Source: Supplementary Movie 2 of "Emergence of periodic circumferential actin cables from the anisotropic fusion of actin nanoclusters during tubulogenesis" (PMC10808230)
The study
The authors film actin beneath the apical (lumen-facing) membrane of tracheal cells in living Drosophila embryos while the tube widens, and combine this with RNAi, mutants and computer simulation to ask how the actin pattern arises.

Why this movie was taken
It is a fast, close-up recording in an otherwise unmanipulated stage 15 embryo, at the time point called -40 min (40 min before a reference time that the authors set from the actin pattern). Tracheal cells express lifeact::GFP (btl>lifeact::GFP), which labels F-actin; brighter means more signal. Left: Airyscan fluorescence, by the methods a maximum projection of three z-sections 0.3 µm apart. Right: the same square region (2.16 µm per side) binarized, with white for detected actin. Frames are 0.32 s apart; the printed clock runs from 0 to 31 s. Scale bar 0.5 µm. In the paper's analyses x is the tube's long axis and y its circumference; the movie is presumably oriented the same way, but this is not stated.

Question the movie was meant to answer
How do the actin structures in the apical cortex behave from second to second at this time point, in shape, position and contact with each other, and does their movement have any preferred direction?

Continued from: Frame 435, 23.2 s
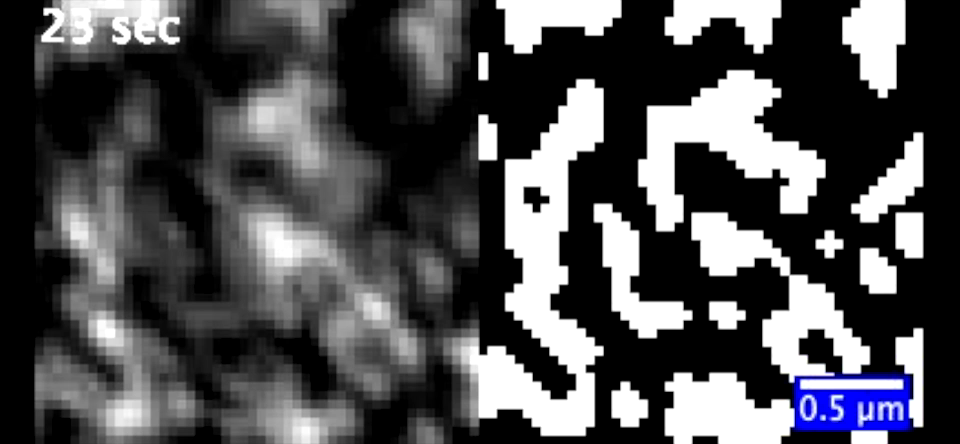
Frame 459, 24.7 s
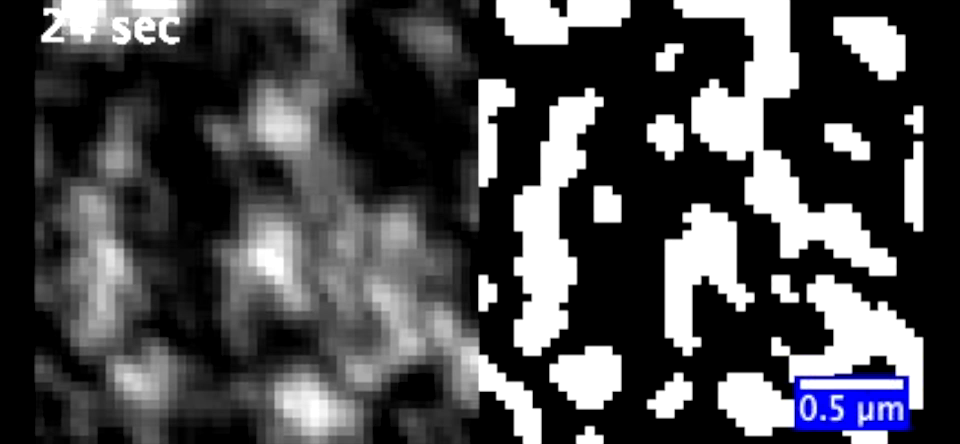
The cortex keeps the same actin-rich places while the contacts drawn between them differ in each step. The upper-centre actin touches the lower site on one flank at 23.4 s and on the other at 23.9 s, and is separate at 24.7 s. Neither contact behaves like a stable crosslink, but each is near the threshold, so it is uncertain that either was mechanically made or broken.

At 24.2 s the upper and lower actin are both dimmer and the lower resembles a bar roughly along the presumed tube axis; whole-field signal is also slightly lower, so the dimming may not be local. The two lower places are distinct at 24.7 s, the inner as a bright inverted V and the outer as a mesh. Toward one side the circumferential rod averages the same strength as before, straight at 23.9 s and about 1.3 µm long at 24.7 s. Its presence in the same place since about 14 s is better explained by one lasting structure, seen with varying clarity, than by repeated reassembly. It suggests a local circumferential bias, without drift along either axis.

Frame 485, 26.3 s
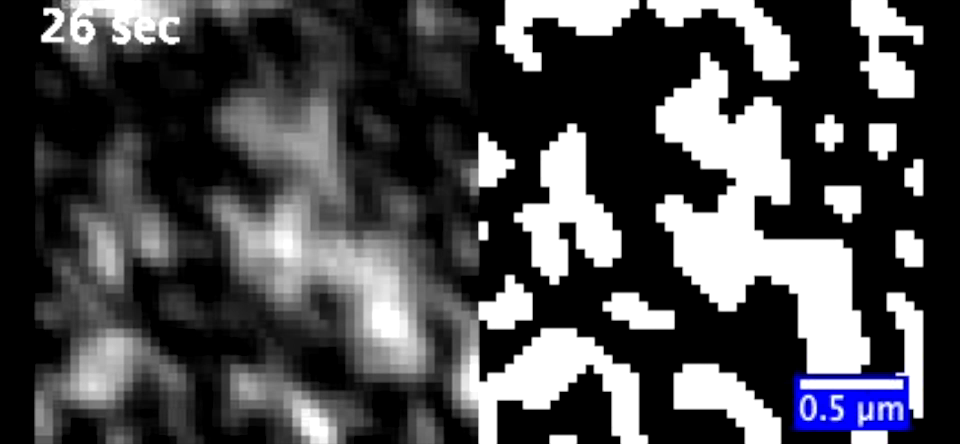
The cortex keeps a bright core at the inner lower place throughout, with an average lifeact signal as high as at any time so far, so actin is retained or replaced there whatever surrounds it. The upper-centre focus and the circumferential rod average somewhat less than in the preceding seconds, though not beyond their usual spread. A strand links upper and lower sites at 25.5 s, when the lower actin forms a band over 1 µm long, and the map parts and rejoins them in the following steps.

The outer lower place is nearly empty at 26.1 s and the brightest focus at 26.3 s. If real, that would need filaments to gather or enter the imaged layer within one step; but values at this place vary independently from step to step, so one jump does not establish refilling. Toward one side the rod looks like an oblique chain at 25.7 s, a rod about 1 µm long at 26.1 s and two short rods at 26.3 s, always over the same place. Neither axis shows sustained drift.

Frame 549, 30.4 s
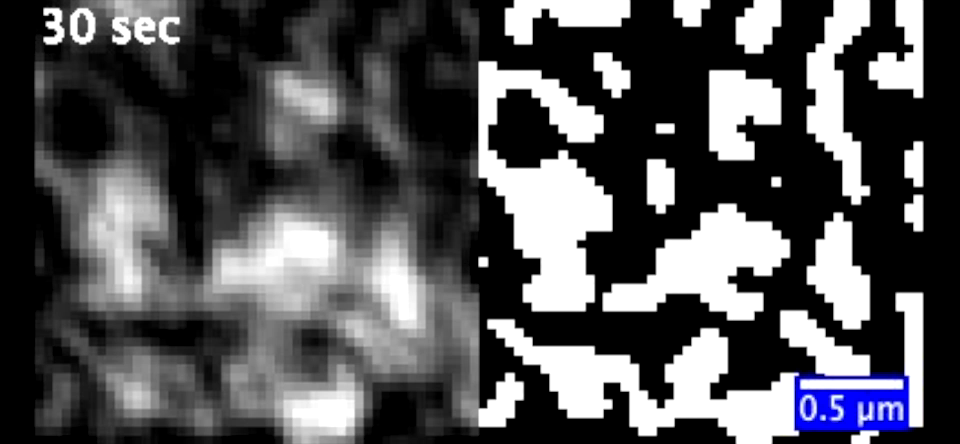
The cortex redistributes actin slowly again. The upper-centre focus, steady until about 25 s, now averages roughly a third less lifeact signal than at its brightest, while the inner lower place reaches the highest level it has shown, about three times its early signal. The outer lower place is centred about 0.2 µm farther out than at 19 s, where signal had been low. Assembly and disassembly at each place, or filaments shifting between them, could do this over several seconds; opposite trends alone do not prove a transfer.

The two lower places are plain at 26.6 s, joined in a bright arch at 28.3 s, and drawn joined or apart in later steps up to 30.4 s. Each stays actin-rich, so the bridge is the uncertain part. Toward one side the circumferential rod is still about 0.6 µm long and 0.26 µm wide when averaged, despite oblique, hooked and broad shapes in single steps, so its orientation has lasted. It has shifted only about 0.1 µm since 14 s. Structures as a whole show no sustained drift along either axis.

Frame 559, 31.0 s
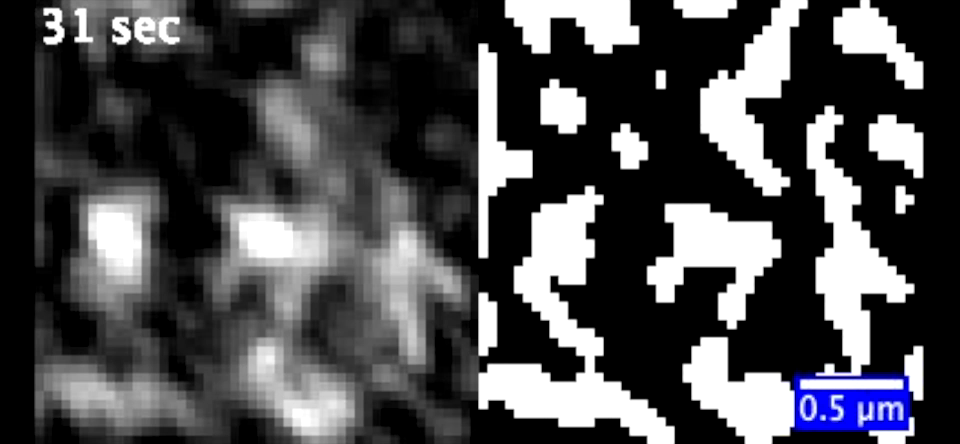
The cortex ends the recording with actin still at its lasting places. The upper-centre actin remains faint on average, a compact focus at 30.7 s and an oblique rod with a thin bent strand at 31.0 s. The inner lower place is bright in both steps, as two foci and then a bar, and the outer one is a separate, dimmer branched strand, in keeping with two gathering places. Toward one side, the circumferential rod's place holds a compact bright focus.

These differences span two steps and match the flicker seen throughout, so they do not show whether filaments are gathering, splaying or being crosslinked. Opposite changes at neighbouring places would also arise from independent fluctuations. Over the 31 s, the image as a whole moved by no more than about 0.2 µm along either axis. The lasting changes were slow gains and losses at particular places, not steady travel of individual structures.

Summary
Tracheal apical actin here combines two layers of behaviour. The first is slow: actin stays at a few places for seconds to tens of seconds and gains or loses signal there. An upper-centre focus, about 0.4 µm across, keeps its position within about 0.2 µm and fades by roughly a third in the last seconds. A rod beside it disappears over about 10 s. The lower region is handed from place to place: its first bright spot fades as one about 0.3 µm away along the presumed tube axis fills, and a further, inner place rises about threefold by the end. Two lower places are distinct by about 18 s. A rod along the presumed circumference, about 0.6–0.9 µm long, builds up from about 8 to 15 s and lasts to the end in time averages. A large assembly at the field's edge brightens until about 12 s, then fades.

The second layer is a flicker of rods, foci and contacts renewed at every step. Outlines 0.32 s apart are almost no more alike than outlines 1 s apart, and the flicker accounts for more than half of the signal's variation in time. It behaves like photon noise added to slowly changing actin, though filament motion completed within a step could look the same. Myosin, crosslinkers, thermal motion and filament turnover are not reported by this movie. No regular parallel array forms.

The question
Shape, position and contact are answered only in part. Positions are stable and contents change slowly. Individual merging and separation cannot be read: the upper and lower sites are joined on the map in about 43% of steps, and being joined in one step does not alter the chance in the next (45% against 42%). Such contacts, including the network at 13.3 s and the chain at 7.3 s, may be threshold crossings.

I found no steady flow: successive 5 s averages align within 0.1 µm. The lower region's signal did shift inward, by fading at one place and filling at another. Best-matching displacements between steps are nearly equal along both axes, but no larger than those noise would give, so they neither prove nor exclude isotropic jostling. Slow structures lean modestly toward the circumference. In the companion movie at 0 min, the same measures find a much stronger shared orientation and higher agreement between steps, so they can detect order. Its parallel cables run in the direction taken here as the circumference, which supports the assumed axes. This is one 2.16 µm square.

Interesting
1. Actin occupies the same upper-centre place for 31 s, and a circumferential rod lasts about 15 s, before any ordered array. They could mark membrane anchors or nucleation sites, and the rod an early orientation bias. Their persistence is clear; the cause is not. Follow the same regions to later stages with DAAM, a membrane marker and candidate anchors co-imaged, and repeat in DAAM mutants.

2. The lower actin moves by filling a neighbouring place as the first fades. This could be local disassembly and assembly, or filaments passing between places. Photoactivated actin would separate these. Faster opposite brightening of the upper and lower sites (17.7, 20.6 s) is not supported: their step-to-step changes are essentially uncorrelated.

3. The fast flicker leans on one diagonal in every part of the field, so the recurring oblique rods may be recording grain. Fixed embryos imaged with the same settings would show how much flicker comes from noise, and faster or brighter recordings whether any real motion remains. Speed alone does not rule out growth: formins reach about 1.5 µm per second (DAAM1, in vitro) to 4 µm per second (mDia1) in other work [PMC6867828].

